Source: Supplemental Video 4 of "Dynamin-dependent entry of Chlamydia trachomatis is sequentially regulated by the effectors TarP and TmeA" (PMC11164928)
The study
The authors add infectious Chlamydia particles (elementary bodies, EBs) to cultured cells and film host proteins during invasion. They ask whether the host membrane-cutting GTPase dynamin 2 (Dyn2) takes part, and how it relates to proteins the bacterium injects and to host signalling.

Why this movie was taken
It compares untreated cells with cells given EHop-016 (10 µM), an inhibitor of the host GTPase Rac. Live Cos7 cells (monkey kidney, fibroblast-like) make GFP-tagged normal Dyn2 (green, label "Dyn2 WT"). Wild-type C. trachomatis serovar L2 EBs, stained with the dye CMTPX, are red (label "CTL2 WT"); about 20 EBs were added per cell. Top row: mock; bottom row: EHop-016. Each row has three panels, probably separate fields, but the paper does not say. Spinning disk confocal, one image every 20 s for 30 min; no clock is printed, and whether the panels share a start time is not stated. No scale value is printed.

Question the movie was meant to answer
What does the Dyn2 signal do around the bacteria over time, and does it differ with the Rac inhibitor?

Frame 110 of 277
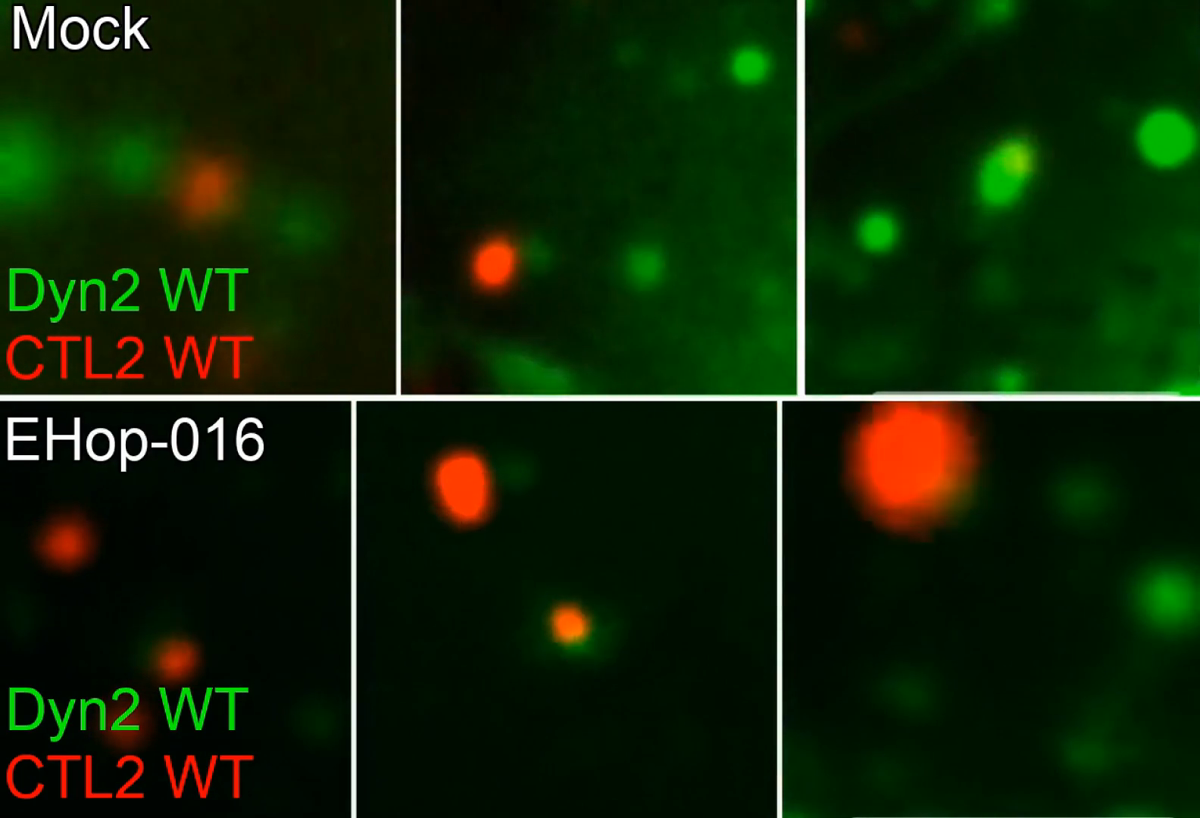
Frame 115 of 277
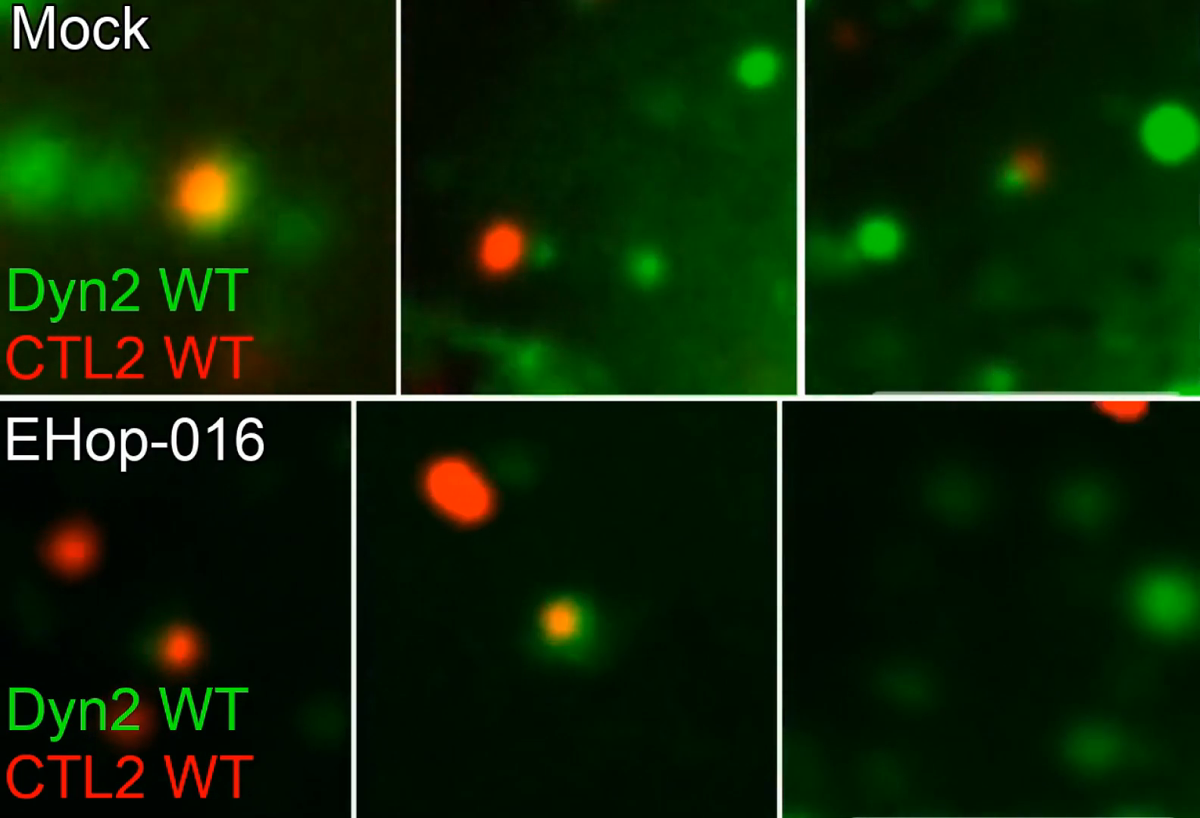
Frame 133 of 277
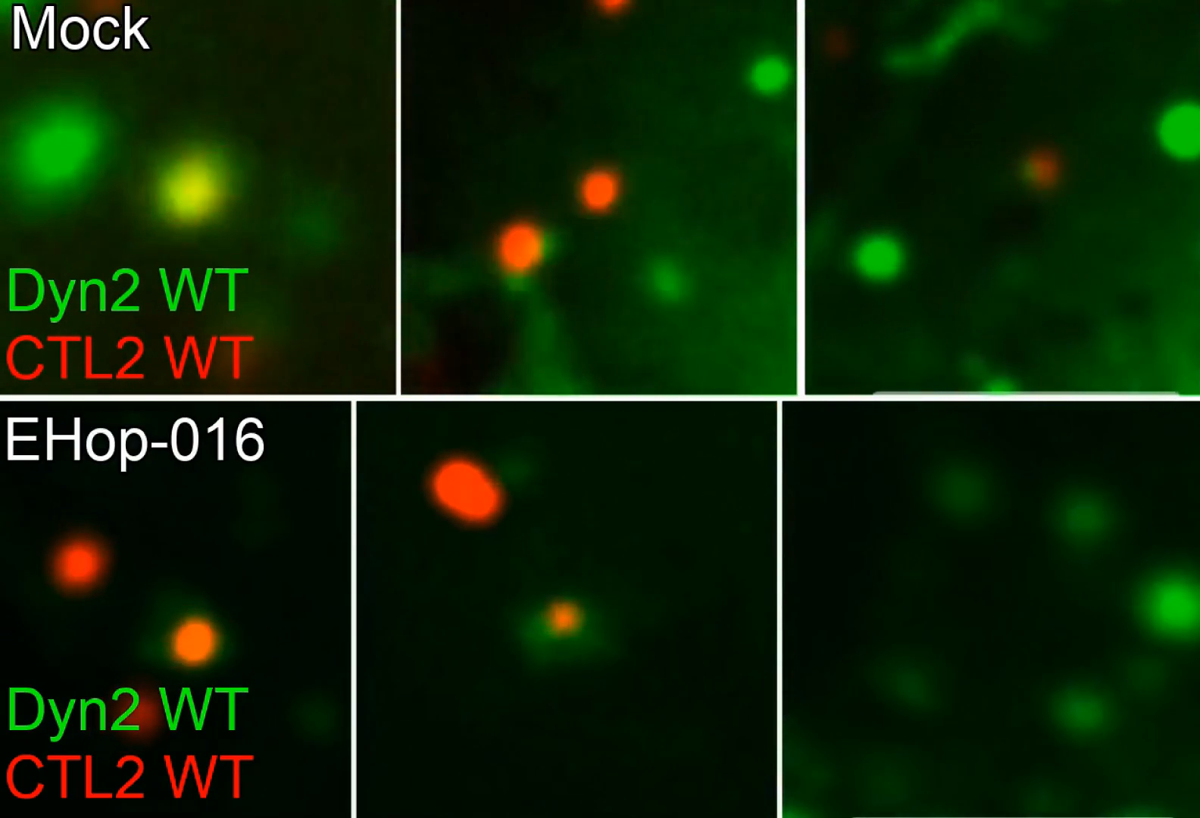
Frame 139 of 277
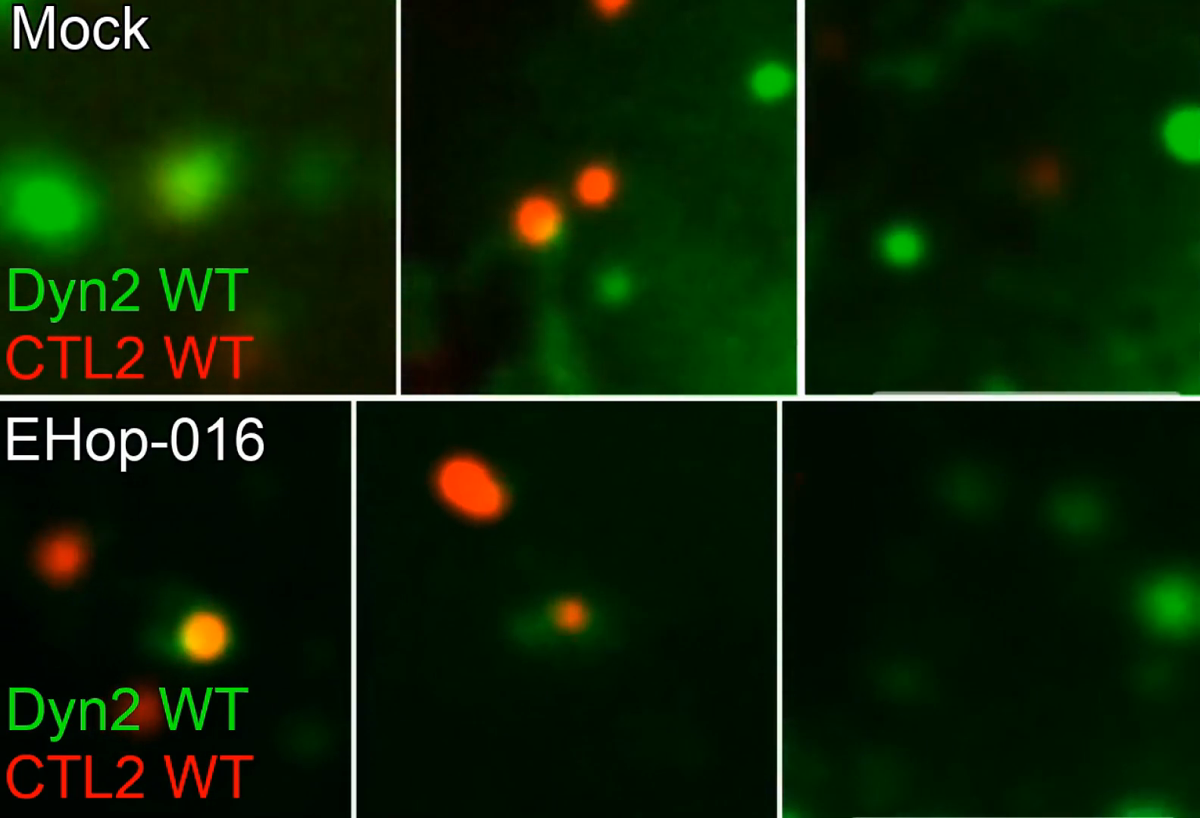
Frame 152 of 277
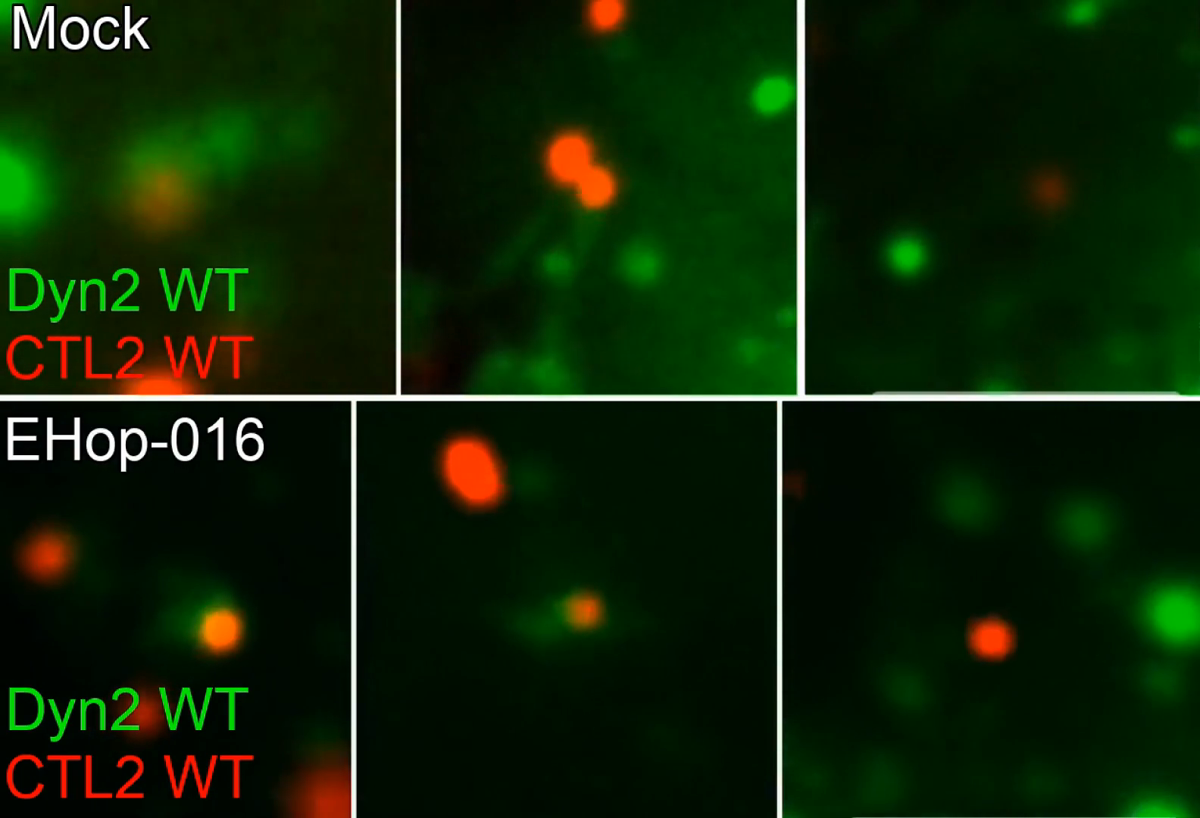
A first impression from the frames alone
Dyn2 patch swings about half a turn around one Rac-inhibited EB before parting from it. Seen: the Dyn2 haze starts below and to the right of the EB (frames 110-118). It lies beneath it by 125-133, to its left by 139-188, then upper left (201-205) and above (211), before lying clear of it (219). The EB itself barely moves. The shift goes one way over about 12 min, and the broad haze condenses into a compact body on the way. The notes record only a persistent one-sided site. Inference: a Dyn2-bearing membrane fold or compartment may slide or be drawn around the particle, or the EB may roll in a cup, with normal Vav-Rac signalling reduced. Chance drift of an independent compartment past the EB is the main alternative.

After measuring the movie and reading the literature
Dynamin patch shifts around a bacterium, then leaves
At one Chlamydia particle in a cell given a Rac inhibitor, a patch of the membrane-cutting protein dynamin 2 moved in two bouts from below-right, underneath and round to the top before a compact blob left, but a similar large shift was clear at an untreated particle too, so the drug is not shown to be the cause.

The cause cannot be tested in this movie: it has no membrane marker, actin probe, depth or fast imaging. What can be tested is whether the patch moves, and whether that is special to the Rac inhibitor.

It moves. At one EB in the second EHop-016 field, dynamin 2 builds up from about frame 98, forms a skirt to the lower right and below, reaches the left by frame 143, stays there for several minutes, then passes above while condensed, and parts. Its angle turned about 270 degrees clockwise in frames 107-211, with other settings giving about 200 to 330. Steps are smooth, 10 degrees against 58 when shuffled.

Several measurements count against the first reading. The turn is two bouts separated by a pause, with a 36 degree reversal. The one-way trend is weak when neighbouring steps are grouped (p = 0.063), and the site was chosen for looking striking. The EB moves 41-45 px. The compact body's last step is a 65 px jump in one image, so that it is the same body is inferred. After frame 185 a straight path fits as well as an arc, and a tail stays behind at lower right.

Across 11 hand-seeded sites, the largest sweep reached 180 degrees in 3: 1 of 3 with EHop-016, 2 of 6 mock, 0 of 2 with wortmannin. One of the mock values (375) is doubtful because of a jump. The other mock site is clear by eye: lower right to left and above in about six images, followed by Dyn2 bodies parting on its left. Rac inhibition is thus not needed, though these few records of unequal length cannot exclude a modest effect. Most sites do not show a large sweep.

My best account, about 55%, is an asymmetric entry structure that remodels while Dyn2 persists, with a remnant leaving as a compact body. Two joined events are next, about 33%. True circling is about 9%. All three are inference. Common drift and bleed-through are excluded as whole explanations.

The paper reports longer Dyn2 retention under EHop-016 and plots intensity, not position. Off-centre Dyn2 is visible in Fig 1a. Fig S4 and several other figures were not opened as images. The nearest outside paper opened describes macropinocytosis-like entry of the same serovar, without following dynamin's angle in the passages read. What is new is a description of one track with one clear parallel, so interest is low to modest.

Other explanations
1. Two structures: the skirt fades while a second Dyn2 compartment condenses or arrives at left and moves past, so the 'swing' joins two events. About 33%. For: left signal dims at 164-170 and rebrightens at 178-200, a separate tail persists at lower right, and from frame 185 a straight path fits the body relative to the EB as well as a circle (residual 3.1 against 3.5 px). Against: no body is seen approaching, and the first bout is continuous in the polar map.
2. Directed circling: a fold sliding round the EB, or the EB rolling in a cup. About 9%. For: 74% of steps one way. Against: pause, a 36 degree reversal, block p = 0.063 at a chosen site. Rolling cannot be seen in a round spot.
3. Common cell or stage drift. About 2%. EB, body, red clump and other spots follow different paths.
4. Bleed-through, saturation or repeated frames as the whole cause. Under 1%: the sweep survives bleed factors 0-0.4 and repeats are the expected 3 frames per image. Focus was not measurable and may affect brightness.
Cause by reduced Rac signalling, a separate question: not supported (EHop 1 of 3, mock 2 of 6, one doubtful), but too few sites and unequal record lengths to exclude a modest effect. Longer Dyn2 residence, reported by the paper, would give more time for wandering (inference).

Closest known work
PMC11164928 (source; opened, passages and figures): same movie; prolonged Dyn2 retention with EHop-016 and visible off-centre Dyn2. Not there in what I read: position around the EB over time, or departure of a compact body.
PMC5955597 (opened, passages only; nearest outside paper): C. trachomatis LGV2 entry by macropinocytosis-like events and filopodial capture, with SNX9, a dynamin partner. Same: entry structures are varied and ruffle-like. Differs: passages read give no Dyn2 angle over time, and dynamin inhibitors had a limited effect on entry.
PMC5481797 (abstract opening only): circular dorsal ruffles as moving actin fronts, larger scale, no bacteria.
PMC3236215 (abstract opening only): dynamin 2 in actin comets; a lead for carriage of the departing body.
Searches returned no title or abstract describing a Dyn2 patch moving round an EB. What is left as new is descriptive: one measured track, with one clear partial parallel in untreated cells.

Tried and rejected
Random jumps: rejected; steps are far smaller than in shuffled order. Bleed-through: rejected by varying the factor. Common drift: rejected by tracks of body, EB and other spots. Automated EB detection: labels were tracked as EBs, so only the target track was kept and 11 sites were re-tracked from hand seeds with label text masked; these still differ in length and in nearby green spots. Body tracking after frame 212 failed because the body jumped out of the window and the tracker returned to the EB; the peak list and images were used. Circle against line for the late path: cannot distinguish. That the departed body is the earlier upper spot (seen to 188, gone by about 193) was checked by eye: nothing there at 193-211, so less likely but not excluded.

